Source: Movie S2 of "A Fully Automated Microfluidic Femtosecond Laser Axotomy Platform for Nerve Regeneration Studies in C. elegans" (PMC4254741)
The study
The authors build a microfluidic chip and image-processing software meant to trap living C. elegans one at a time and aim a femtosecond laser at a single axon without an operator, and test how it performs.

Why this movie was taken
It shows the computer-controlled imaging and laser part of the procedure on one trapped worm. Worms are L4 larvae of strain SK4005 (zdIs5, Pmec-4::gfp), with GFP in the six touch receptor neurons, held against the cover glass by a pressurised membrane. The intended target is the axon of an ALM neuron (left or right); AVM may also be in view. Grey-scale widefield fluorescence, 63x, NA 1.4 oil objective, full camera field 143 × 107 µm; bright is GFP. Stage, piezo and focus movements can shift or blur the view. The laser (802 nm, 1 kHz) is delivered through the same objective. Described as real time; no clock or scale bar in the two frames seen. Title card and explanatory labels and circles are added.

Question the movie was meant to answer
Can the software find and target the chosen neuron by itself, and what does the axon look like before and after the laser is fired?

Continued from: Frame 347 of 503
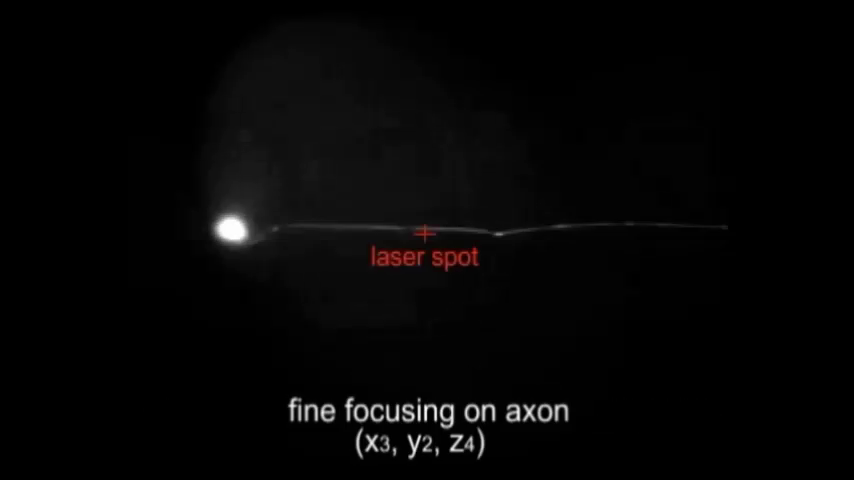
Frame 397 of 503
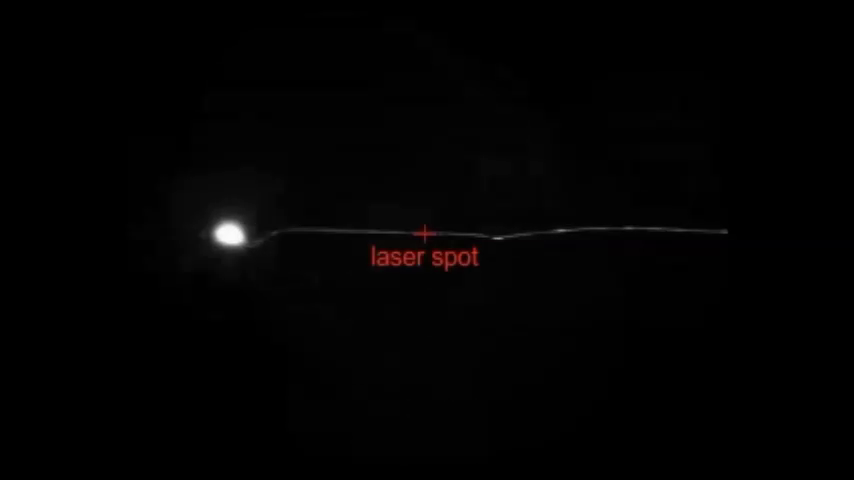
The axon now reads as one GFP-filled process from the hooked start at the soma, past the kink, to the edge of the field, and nothing suggests that it has been cut. As the focus search sharpens it, GFP appears across most of the short dim interruption beside the target, far too evenly for injury or repair. Much of that interruption was therefore a dip out of focus, perhaps with compression loss, but a shallow dip stays at the same place, so a slightly thinner stretch is still possible. The mark itself hides about 3 µm of axon.

In one step, soma, hook and kink then shift sideways together by about 1.2 µm, bringing the axon under the laser mark. A shift this uniform, without bending or stretching, fits a stage correction better than muscle contraction. The injury should now fall on the axon more than on neighbouring hypodermis.

At the same step the diffuse glow of the body drops about eightfold, while the far axon brightens and the stretch near the soma dims. Tissue autofluorescence would not vanish so suddenly, so the imaging settings or the clip probably changed, with a slight change of depth; the later part of this interval is the fair pre-laser baseline.

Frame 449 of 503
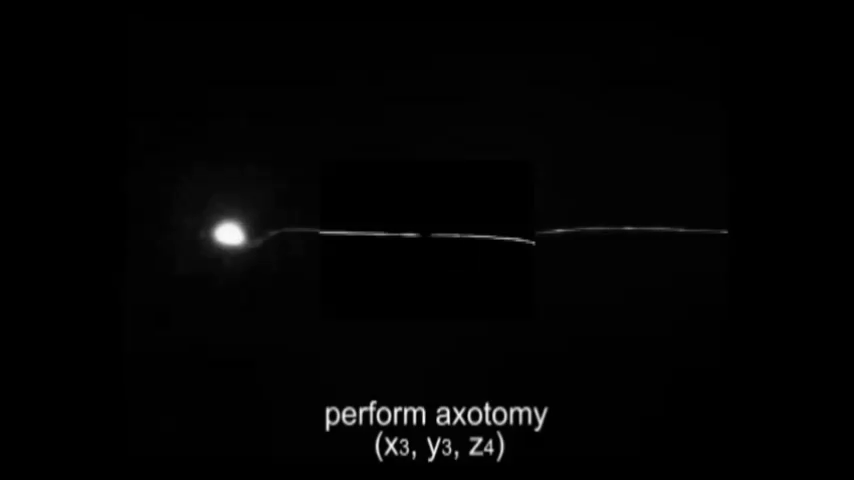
The axon now appears to have been severed: after a laser symbol is shown and the mark is removed, a new dark gap lies exactly where it was aimed, about 47 µm from the centre of the soma. The gap is already present in the ordinary view, before any enlargement, and measures roughly 1.5-2.5 µm, close to the 2.0 µm gap that femtosecond cuts left in worm motor axons in other work (PMC7066168). The mark hid the moment of injury. The soma, the kink and the axon on either side keep their places and most of their brightness, so focus drift is unlikely and the damage looks confined.

The gap does not refill while the ordinary view lasts. Free GFP would probably diffuse across so short a bleached stretch within about a second, so a cut is favoured over bleaching, but only if that view is live, which is not certain. The stumps show no clear retraction or swelling yet; calcium entry and resealing have probably begun, but GFP does not report them.

The enlarged view then inserted over the axon shows both ends in line, not a bent or displaced axon. A slight dim spot just on the soma side matches the earlier interruption, so the laser gap is separate from it.

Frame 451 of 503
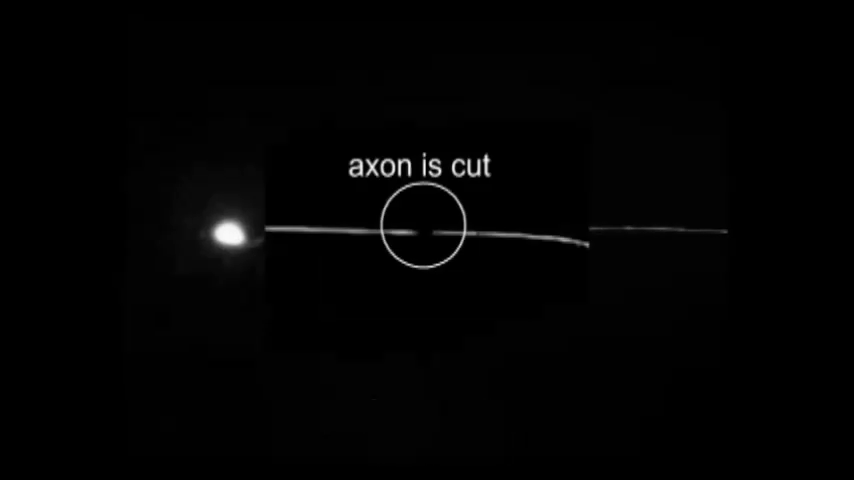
The axon remains divided, and its cut ends have not measurably drawn apart over these two frames. The gap looks wider only because the inserted view is enlarging: the gap, and the distance from it to the dim spot on the soma side, both grow by about half, as does the whole insert. Retraction would have widened the gap alone. Outside the insert, the soma and far axon are unchanged, so the body wall is still held and the damage still looks local.

The soma-side end stays brighter than the first few micrometres beyond the gap. The axon was already dimmer on that far side of the target before the laser mark was removed, so a depth difference or uneven axon is likelier than bleaching; without swelling it does not show that cytoplasm is piling up. The ends are probably resealing. Attachment to the epidermis, which in other work couples lateral touch axons to it at hemidesmosome-like sites (PMC6952388), may limit their recoil, but neither is visible.

The label "axon is cut" is the authors' interpretation; the gap agrees with it, though an enlarged still would not independently test GFP refilling.

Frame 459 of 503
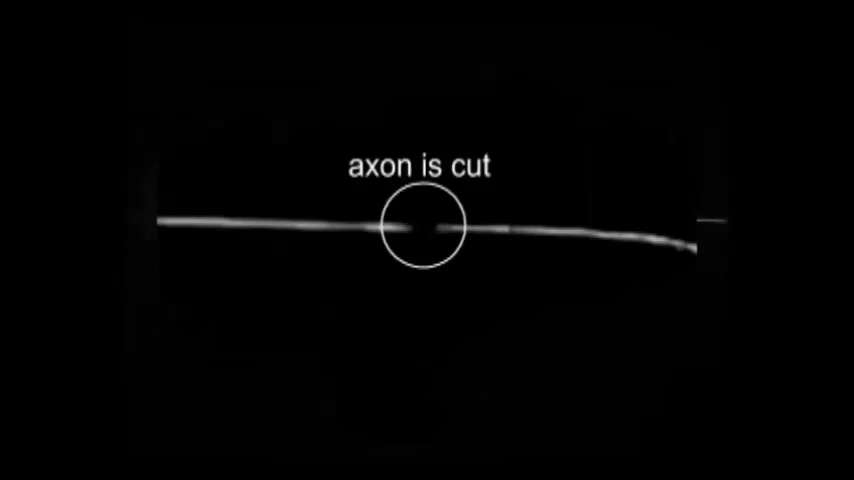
The axon is still divided in the enlarged view, with no measurable retraction: both the insert and the gap grow by the same factor, about 1.7-fold in two steps, so the gap keeps its width of about 1.5 µm relative to the axon. The cut ends stay roughly in line and show no obvious bulb. Attachment to surrounding hypodermis may limit recoil, and calcium entry and membrane resealing are probably under way, but GFP reveals neither.

Outside the insert, the soma and far axon shift together early in this interval, by roughly 4 µm for the soma, without visible bending, and the far axon then stays put; the spreading insert soon hides the soma. A stage adjustment or a slight movement of the worm under the membrane could do this. The surrounding view is therefore probably still running, while the insert, which does not follow the jump, is probably a held image. Severance remains plausible, but the enlargement cannot test whether GFP refills the gap. In other work a cut is told from bleaching by retraction of the ends, sealing or bumps at the cut, or spilled axoplasm (PMC3590135), and none of these can be seen here.

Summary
ALM touch neurons sense gentle body touch through channels along a long axon under the cuticle and relay it to interneurons that drive backing away. Here mec-4-driven GFP only outlines the cell; it does not report activity. The frames carry no clock. After the title card, one neuron, probably ALM, appears by frame 95 with a bright soma and a thin axon. Axon brightness changes to frame 295 mostly follow focus, since soma and axon lie at different depths. The worm is carried to bring the soma near the centre (by 227), then about 40 µm along the axon (by 341), while the body wall stays largely still. By 343 the axon can be followed to the field edge, and by 397 a sideways shift of about 1.2 µm has put it under the laser mark. Once the mark fades, at about 418, a new gap of roughly 1.5-2.5 µm appears there, about 47 µm from the soma centre, leaving most of the axon beyond it. It is visible at ordinary scale before an enlarged view is inserted (445). No retraction, swelling or regrowth is seen to the end of the file, in what is probably a held image.

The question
The movie answers it partly. Captions and movements show the soma being ringed, centred and focused (95-295), and its axon brought to the laser mark (328-397), as automation would; the frames cannot prove that no operator intervened, and one worm says nothing about reliability. Before firing, the axon is thin and essentially continuous, with a short dim interruption that shrinks to a shallow dip on focusing (341-397). The background glow falls abruptly at 382, probably with imaging settings or a clip change, so only later frames are a fair baseline. Afterwards, a new local gap separates aligned ends while neighbouring axon stays bright (418-459). Severance is likely, but the mark hides the injury, and neither the short ordinary view nor the enlargement excludes bleaching. ALM identity is probable, not proven.

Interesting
The axon has a persistent kink with a bright point about 64 µm from the soma centre (343). It could be a varicosity, an attachment to hypodermis or buckling under the membrane. I am confident it belongs to the axon, but not of its cause; imaging before and after releasing pressure, with mitochondrial and attachment markers, would separate these.

The cut ends stay aligned without obvious recoil (449-459). In other work lateral touch axons are coupled to the epidermis at hemidesmosome-like sites (PMC6952388), which may hold them, but confidence is low because the view is probably a still. Continuous imaging for minutes, in wild type and in mutants with weakened axon attachment, would test this; photobleaching a similar stretch would show how fast GFP refills an intact axon.

The axon leaves the soma through a hook and runs at a different depth (245, 341). This could reflect normal anatomy or flattening by the membrane. I am fairly sure of the depth difference; confocal stacks of trapped and unpressed worms would reveal its origin.

